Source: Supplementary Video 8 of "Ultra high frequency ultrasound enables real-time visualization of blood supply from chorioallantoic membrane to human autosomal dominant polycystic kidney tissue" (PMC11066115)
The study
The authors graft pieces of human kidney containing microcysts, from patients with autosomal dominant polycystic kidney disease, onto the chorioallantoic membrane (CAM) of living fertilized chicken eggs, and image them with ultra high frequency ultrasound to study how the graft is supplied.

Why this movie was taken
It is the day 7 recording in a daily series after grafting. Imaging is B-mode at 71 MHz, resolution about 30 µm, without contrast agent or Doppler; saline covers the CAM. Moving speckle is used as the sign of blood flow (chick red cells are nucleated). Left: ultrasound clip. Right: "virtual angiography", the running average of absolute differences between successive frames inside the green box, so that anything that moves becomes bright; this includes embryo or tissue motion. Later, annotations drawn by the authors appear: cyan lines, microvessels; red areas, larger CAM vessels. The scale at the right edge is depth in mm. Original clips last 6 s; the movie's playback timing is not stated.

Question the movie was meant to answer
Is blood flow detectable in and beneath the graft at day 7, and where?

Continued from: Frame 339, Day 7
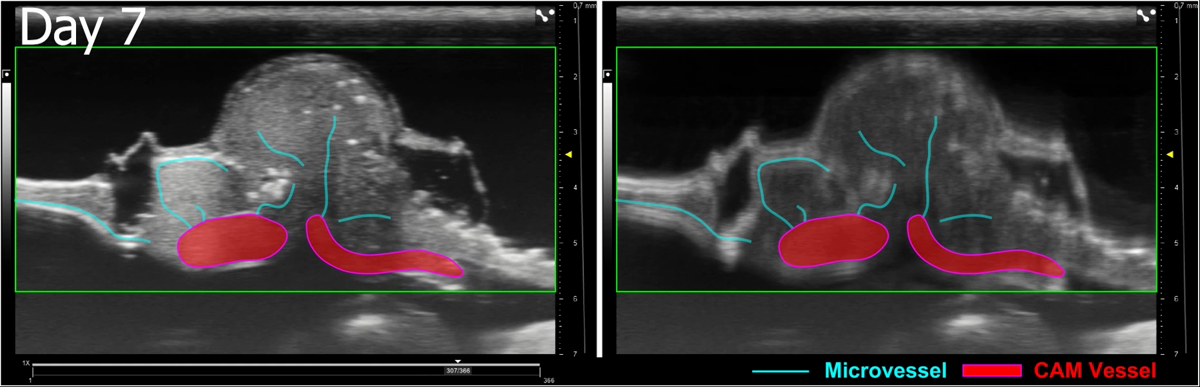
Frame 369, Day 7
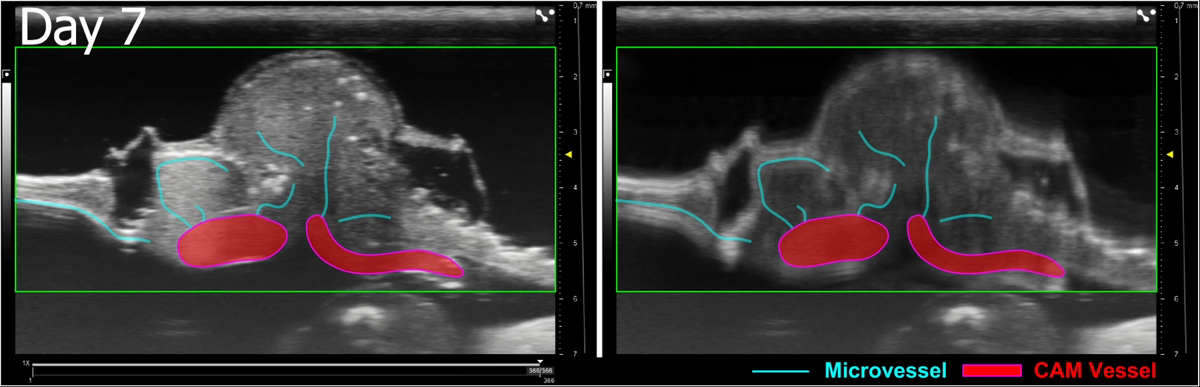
Chick blood very probably fills and moves through the large CAM vessels and possibly the graft, but the embryo's last push adds no evidence of flow. If the counter spans 6 s, the graft lay nearly still for about 0.65 s. With the microvessel lines lifted during this rest, the motion map, still the stored first-pass average, showed only faint streaks in the dome, largely along the beam. One of them follows the authors' longest line, but no branching track appears. Supply to the rest of the dome therefore depends on the authors' tracing.

The embryo's echo dipped by about 0.2 mm, then rose about 0.5 mm within 0.15 s or so, lifting the flank above it by about 0.2 mm and the dome by about 0.15 mm. The flank then lost nearly half of its lift and the dome about a third.

During the lift, a dark slit beneath the flank near the long vessel's tip, barely visible at rest, widened. It could be fluid, or lumen displaced from the fixed outline. By day 7, supply beneath the graft is the stronger conclusion; flow inside is plausible but less certain.

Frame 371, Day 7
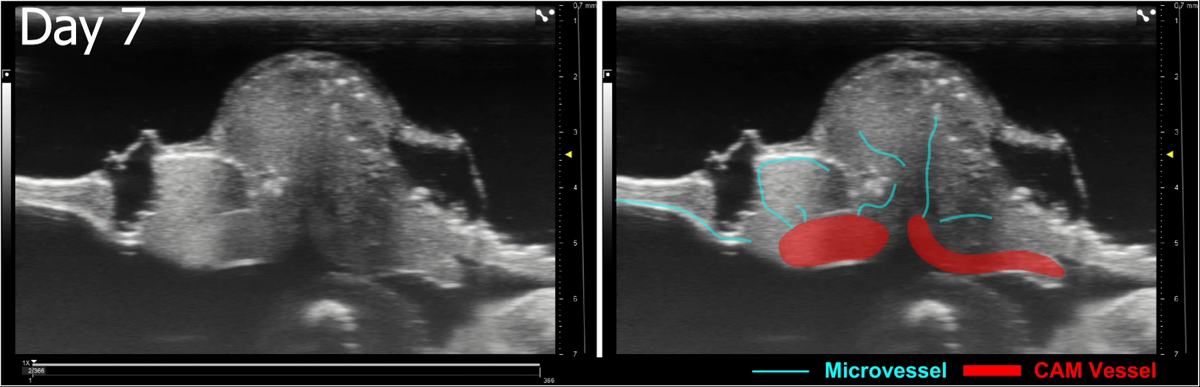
The graft and embryo did nothing new here: they held still as the clip ended, and the differences afterward come from its restart. The motion map has been replaced by plain ultrasound beneath the authors' tracing, which tests anatomy rather than flow.

The broad CAM vessel passes that test best. Its outline fits between the curved upper echo and the bright lower one, probably opposite walls of one lumen filled with echogenic chick blood. The long vessel follows the graft's base less distinctly. The dark slit near its tip is clear at the clip's start as well as at its end, both times with the flank sitting about 0.1 to 0.25 mm above its level in the quiet spell, so it probably opens wider whenever the flank is raised.

The microvessels have no obvious walls in the unmarked tissue, as expected if they lie near the 30 µm resolution limit. The loop in the flank hugs the tissue's surface and its border with the fluid pocket, where membrane motion could mimic flow. Blood supply within the graft remains plausible but unproven here.

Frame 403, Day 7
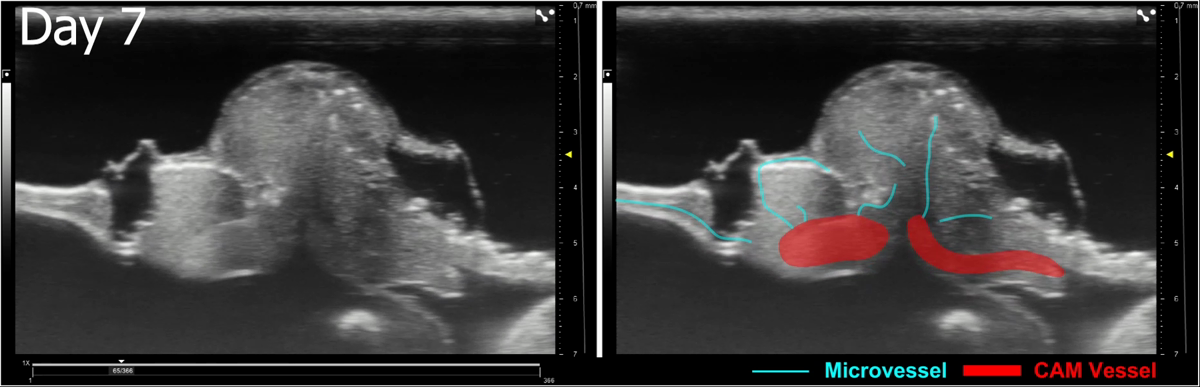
The embryo's two early movements replay, first nudging the graft and then drawing it deeper, so this third pass gives no independent evidence of flow. If the counter spans 6 s, the embryo-side flank rises and recoils within about 0.3 s and then rests. The embryo's echo later flattens and retreats, and in the last 0.15 s or so the dome's summit sinks about 0.2 mm.

Without the motion map, the graft can be seen sliding through the imaging plane: its basal bright specks fade or rearrange with both movements, then largely return. The marked microvessel beside those specks could therefore partly reflect bright tissue entering and leaving the plane, not only moving blood.

The dark slit at the long CAM vessel's tip moves with the flank and appears continuous with the dark space below, which favours a fluid-filled recess over a lumen. Supply beneath the graft remains probable, while flow within it remains unproven.

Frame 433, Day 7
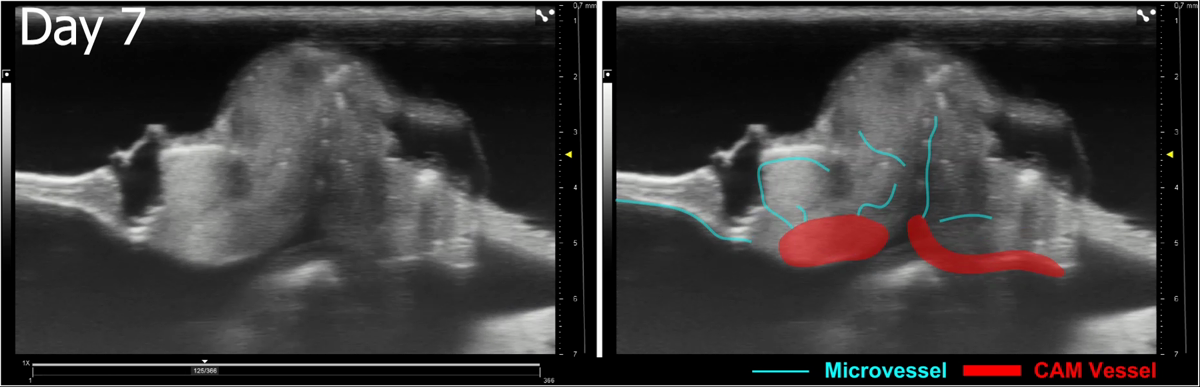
The graft is lifted again in this third replay, so the event is not new evidence of flow, but without the motion map its effect on the vessels is easier to see. If the counter spans 6 s, graft and embryo lie nearly still for about 0.65 s. The far CAM and flank then begin to rise, and within about 0.05 s the embryo's central echo sweeps about 2 mm sideways beneath the graft and rises, while its marginal echo flattens and spreads beneath the near flank. The far CAM gains about 0.4 mm and the embryo-side flank 0.2 mm before easing. A second push then raises the dome to about 0.4 mm and the flank to roughly 0.5 mm above rest, still climbing at the end. Since the far CAM moves no later than the visible embryo, a push from below is likely but its start is not captured in this plane.

At the lift, the broad CAM vessel's curved upper echo and darker interior disappear into uniform tissue. Compression of its lumen is possible, but a slide out of the imaging plane is likelier, because the basal specks vanish too and rounded spots appear in the flank and dome. The long vessel's fixed outline now lies largely below the tissue, and the flank loop no longer hugs its surface. The tracing therefore describes the resting graft, and perfusion inside it remains unproven.

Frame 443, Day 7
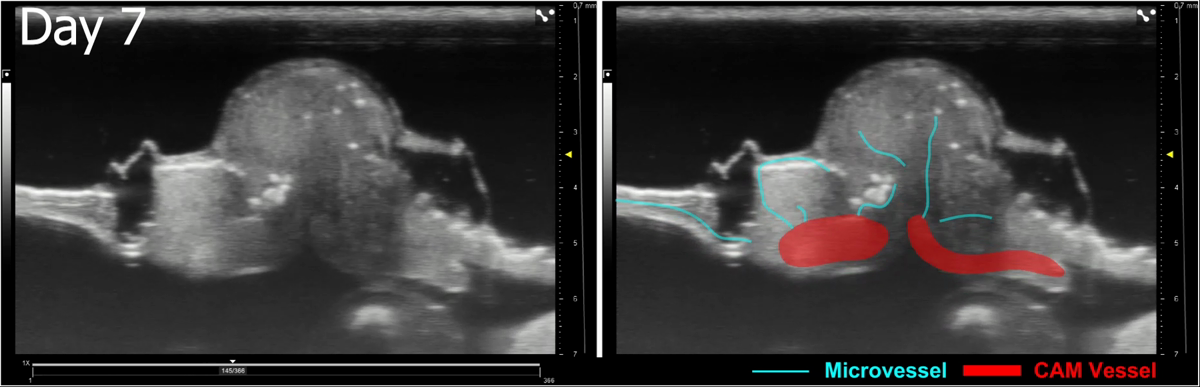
The embryo finishes its push and withdraws, and the CAM and graft fall back with it. If the counter spans 6 s, the embryo-side flank climbs a further 0.35 mm in about 0.1 s, then drops roughly 0.75 mm over the next 0.25 s, fastest at first. The dome's summit falls about 0.5 mm from its peak. The embryo's rounded echo retreats further, about 1 mm, and a dark gap reopens beneath the flank. Tissue and embryo are therefore separating, as expected if the push was by contact and elastic tension and weight then returned the graft.

The basal specks reappear in step with the fall, the broad CAM vessel's curved upper echo returns briefly, and the rounded spot in the opposite flank fades last. That concerted return favours sliding through the imaging plane over collapse and refilling of the vessel, though brief compression is not excluded. This recoil is a replay, so perfusion within the graft remains unproven.

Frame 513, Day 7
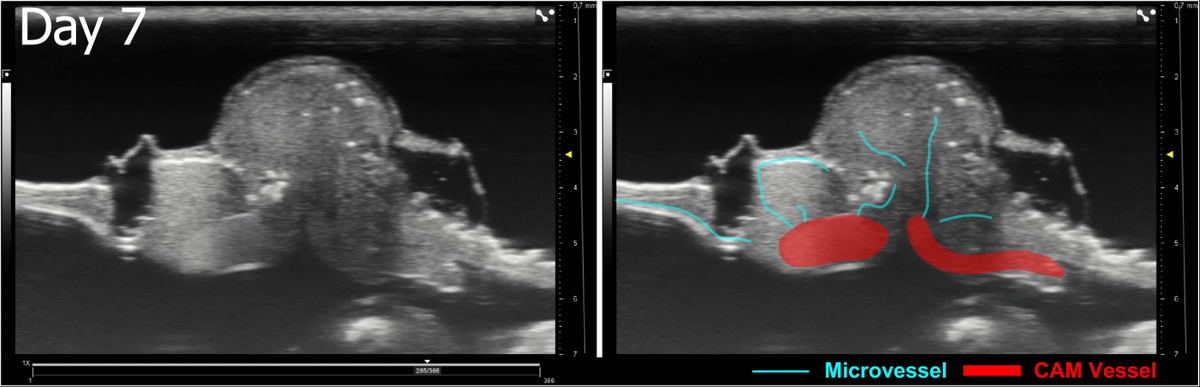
The embryo withdraws slightly further and then keeps moving, while the CAM and graft return to a steady rest. If the counter spans 6 s, the embryo's rounded echo sinks another 0.4 mm or so in the first 0.4 s and the embryo-side flank follows by about 0.2 mm. Both largely recover within the next 0.4 s. For the remaining 1.5 s the tissue barely moves, although sheet-like echoes, perhaps amnion, keep shifting below it, so little force reaches the CAM.

Through this rest, speckle inside the broad CAM vessel and the near half of the long one keeps changing from frame to frame (correlation about 0.7, against about 0.95 in neighbouring tissue), in the plain ultrasound and without the motion map. The chick's blood is therefore very probably moving there, and the broad vessel's opposing wall echoes show no obvious collapse.

The basal specks dim with the dip, then sharpen and soften again, so small slides through the imaging plane can probably occur even when depth hardly changes. Such slides would alter solid tissue as well as lumen, yet the tissue stays well correlated. Chick hearts beat several times per second, but wall pulsation cannot be judged here. This is a replay, and flow along the marked line in the dome's core remains plausible rather than proven.

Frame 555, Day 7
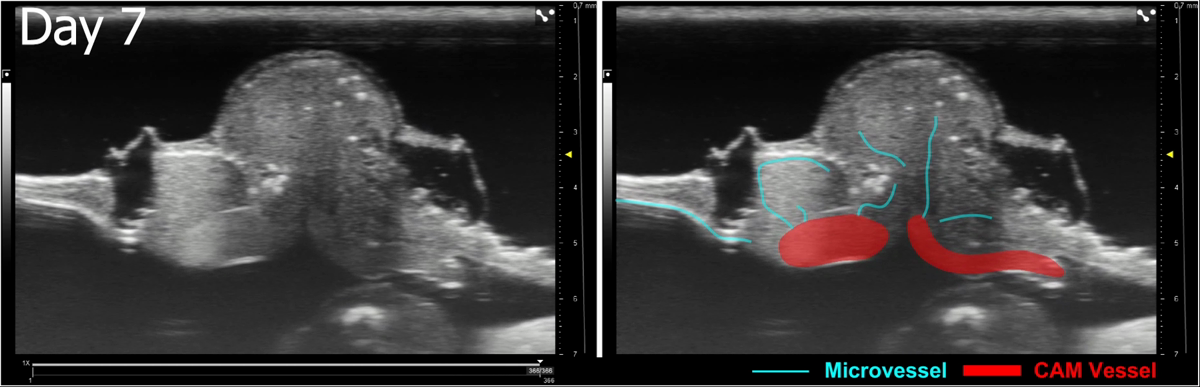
The embryo dips, then pushes up against the flank as the clip ends. This is the last push of the earlier passes replayed, so it adds no independent evidence of flow. If the counter spans 6 s, the graft rests for about 0.9 s while the embryo's echo drifts up, then sinks roughly 0.2 mm. The echo then rises about 0.5 mm within about 0.15 s, its rounded outline nearing the thin echo under the graft. The flank lifts about 0.2 mm and the dome's summit about 0.15 mm. The flank then partly recoils, while the summit loses little and the opposite side stays up.

The rounded, less echogenic spot returns in the opposite flank, close to the end of the marked microvessel loop; it could be a vessel in cross-section or a microcyst. The broad CAM vessel's wall echoes survive this small lift, unlike the larger one. Overall, chick blood very probably flows beneath the graft by day 7, in the broad vessel and the near half of the long one; flow within the graft is plausible along one marked line and unproven elsewhere.

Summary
A human polycystic kidney graft, a dome too thick to live by diffusion alone, sits on the chick's blood-rich CAM. It probably draws on blood carried by large vessels beneath it. All frames are from day 7 and replay one clip three times; the motion map builds up only in the first pass, is a still picture in the second and is absent in the third. Times assume the 366-frame counter spans 6 s. The tissue is nudged in the first 0.3 s and sinks about 0.2 mm near 1 s, the far CAM first. Near 2 s it is lifted in two steps, the dome by about 0.65 mm and the embryo-side flank by about 0.8 mm, and it recoils within about 0.3 s. The embryo is the probable driver, but the far CAM starts as early as its visible echo, so amnion or out-of-plane movement may contribute. From roughly 3.3 to 5.6 s the graft lies nearly still while the embryo keeps moving. During that rest, changing speckle persists in two deep patches, as expected of streaming nucleated red cells. A smaller push near 5.7 s ends the clip. No growth or vessel formation is seen.

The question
The movie answers partly. Beneath the graft, flow is very probable: at each rest, speckle in the broad CAM vessel and the near half of the longer one changes from frame to frame (correlation about 0.7, against about 0.95 in neighbouring tissue). The day 6 recording of the same series shows the same pattern in two similarly placed vessels. The long vessel's far half, under the embryo-side flank, behaves like solid tissue, so flow there is not shown. Within the graft, the authors trace microvessels in the dome, thickened flank and CAM. Only the longest has clear support here: over its lower 1 mm or so, speckle changes more than in matched tissue and a faint streak follows it, in continuity with the long vessel. Shadow along the beam could still contribute. Flow inside is plausible on that line and unproven elsewhere; the repeats add no independent evidence.

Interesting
First, the graft is repeatedly pushed and sheared, with its two sides moving at different moments. Such loading might help or disrupt new vessel connections. I am confident of the displacement, but its effect is a guess. Strain could be tracked daily against vessel density, with some embryos briefly immobilised to compare speckle at rest.

Second, the broad CAM vessel measures about 2 by 0.9 mm in section. It could be a vein dilated by graft signals or a vessel cut obliquely; still, pooled blood is unlikely, because its speckle keeps changing. I am fairly sure it is a lumen with moving blood, not that it is enlarged. A three-dimensional sweep, Doppler and ungrafted CAM controls would decide.

Third, rounded, less echogenic spots appear when the graft is lifted and fade when it returns. They are probably fixed structures crossing the imaging plane, either microcysts or vessels; I am fairly sure of the former point, unsure of their identity. Volume imaging with intravascular contrast would separate them, followed by histology with human- and chick-specific endothelial markers.

